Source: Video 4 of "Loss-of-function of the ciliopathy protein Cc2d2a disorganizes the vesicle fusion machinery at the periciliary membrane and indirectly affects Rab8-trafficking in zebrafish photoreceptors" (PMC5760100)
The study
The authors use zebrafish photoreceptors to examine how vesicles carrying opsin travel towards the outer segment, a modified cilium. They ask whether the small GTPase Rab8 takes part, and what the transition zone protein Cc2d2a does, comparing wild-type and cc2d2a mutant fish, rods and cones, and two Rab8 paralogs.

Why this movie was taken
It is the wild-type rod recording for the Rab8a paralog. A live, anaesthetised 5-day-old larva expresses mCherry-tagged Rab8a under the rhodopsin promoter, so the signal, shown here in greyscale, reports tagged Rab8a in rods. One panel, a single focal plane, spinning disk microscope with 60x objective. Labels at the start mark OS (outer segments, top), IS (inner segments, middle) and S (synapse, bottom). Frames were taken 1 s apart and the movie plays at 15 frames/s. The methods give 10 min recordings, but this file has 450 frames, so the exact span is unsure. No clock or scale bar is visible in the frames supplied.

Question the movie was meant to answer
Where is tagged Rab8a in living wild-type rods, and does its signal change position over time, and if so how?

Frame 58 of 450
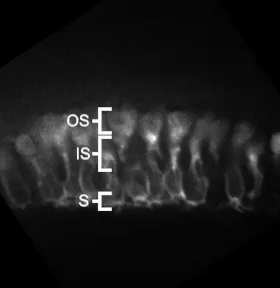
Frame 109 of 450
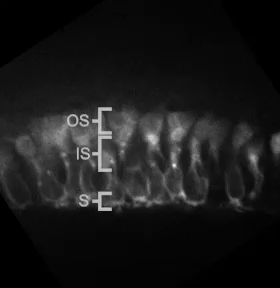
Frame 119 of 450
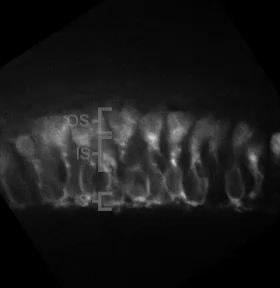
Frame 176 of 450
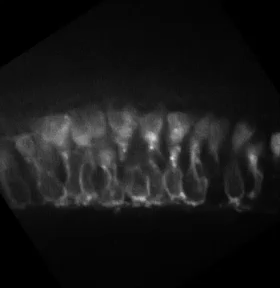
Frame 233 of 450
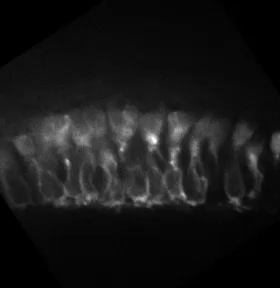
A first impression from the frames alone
One compact Rab8a body shuttles for about 100 frames beside a larger patch, then joins it. Seen: a round spot gathers below the patch (clear at frames 129, 142, 167, 180, 193 and 219). It alternately separates from the patch and presses against it, with reversals about every 10 to 20 frames, and is no longer separate by frame 231. Inference: repeated short excursions ending in a merger look like a tethered endosome or carrier under opposing motors, or a bud still linked to the patch by an unresolved tubule. Known Rab8 models stress docking near the cilium and do not predict this long hesitation next to a larger Rab8a compartment.

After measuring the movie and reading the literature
A Rab8a spot hovers beside a larger patch
In one rod of a living zebrafish larva, a bright Rab8a spot moved back and forth for about 100 frames beside a larger Rab8a patch and then moved into the patch area; this is a single case of the vesicle shuffling that the authors already report, and true fusion with the patch is not shown.

Not testable from this single-plane, single-colour movie: fusion, membrane continuity, cargo exchange and motors. The one related test I could run, counting repeated contacts, did not support a contact cycle.

Rods build their outer segment from opsin-carrying membranes, and Rab8 sits on those carriers. The first reader noticed one Rab8a spot in a wild-type rod that seemed to hesitate beside a brighter patch before joining it. That event is real, in one rod of one movie. From about frame 121 to 222 the spot lies just on the nuclear side of the patch and moves along the cell axis over 8.8 pixels, turning every 6 to 19 frames. The patch stays still and the tissue drifts less than half a pixel.

The reading needs narrowing. The spot dims near three basal turns without the patch gaining equivalent signal, so it probably leaves the plane and its identity is likely, not certain. It is not seen to bud from the patch. At the end, about 73% of the signal lost below appears in the patch area, but a bright body remains visible at the edge and a spot comes down again at frames 255-269. Joining is seen; fusion is not.

I then counted joining and splitting in 17 active Rab8 windows from five movies. The detector found the frame-222 event, so it can see such a case, though it missed the later return. Only 10 of 24 joining ends and 14 of 26 splitting starts had matched signal, against 0.11 to 0.50 at random times. Join-then-split within 60 frames occurred in 1 of 17 windows. The Rab3aa control gave none, but from one rod. What does repeat is plain axial reversal, by eye in 12 of 14 active Rab8 rod windows. An apparent 23-frame rhythm was absent from 46 other listed tracks.

The best explanation, about 80%, is ordinary bidirectional movement of a Rab8a vesicle or cluster beside a larger one. A limb on an unresolved tubule is the main rival: Fig 4 shows lobulated Rab8a membranes and S9 shows vesiculo-tubular build-up in some overexpressing cells.

The source paper already reports and measures shuffling, with displacement near 1 um against paths near 20 um (Fig 7), so hesitation is not unexpected. S8 shows punctate Rab8 in static sections. What remains new is one described example of a long hover beside a larger Rab8a patch, a modest case of a known behaviour.

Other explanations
(a) Bud or limb of the same compartment on an unresolved tubule, about 12%. For: confined range, return to the patch, occasional elongated shapes (f84-100, 185, 203-207, 255-263), lobulated and vesiculo-tubular membranes in Fig 4 and S9. Against: appears at f121 with no loss from the patch; a dark gap at f153-157 and no visible bridge. Test needed: photobleaching or a membrane marker; not available.
(b) Different spots crossing the plane in turn, about 7%. For: sudden dimming and return at f135-137 and f178-181. Against: returns at the same place within a few frames on a smooth track. Test needed: z-stack; not available.
(c) Drift, focus or edit artefact, below 1%.
(d) Overexpression enlarging the membranes; compatible with any of these. The paper says a subset of photoreceptors in this line accumulate vesiculo-tubular structures.

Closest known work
Nearest: PMC5760100 (source, opened). Same movie, same shuffling, quantified. Left as new: one example of a spot hovering about 100 frames beside a larger patch and then moving into it.
PMC3555742 (opened): same group's earlier abstract, 'complex and highly dynamic movements of Rab8 puncta' in zebrafish photoreceptors; no contact events mentioned.
PMC9359993 (opened, passages): FERARI kiss-and-run of Rab5 and Rab11 vesicles on sorting endosomes in C. elegans gut; similar picture, but with cargo flow and tethers, which are untested here.
PMC11980590 (opened, passages): Rab8 on long tubular membranes in human cells and zebrafish embryos; bears on the tubule rival.
PMC4617701 (opened, passages): CC2D2A-NINL-MICAL3-Rab8 docking model with dynein link; no live hesitation in the passages read.
PMC11996680 (search abstract only, not opened): opposing motors on one cargo.

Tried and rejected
Tissue or focus movement: rejected. Duplicated or spliced frames: none. Label fade causing the f121 appearance: label lies left of this rod, and the right-hand reference shows no event. Budding from the patch: not supported.
Rhythm: autocorrelation 0.64 at lag 23, reached by 0.2-0.4% of confined-walk surrogates, but chosen after viewing. Among 46 other long tracks listed in a check, none had a peak of 0.3 or more at lag 17-30; rejected as a general feature.
Kiss-and-run cycle: 1 of 17 windows, not supported. General signal-conserving joining: 10/24 against window nulls of 0.11-0.50, not established. One duplicate call at f222 was counted once. My earlier statement that S2, S6 and S7 repeat 'joining and separating' is withdrawn; only reversals are kept. The S2 two-peak transition count (19) is threshold-sensitive and not used.

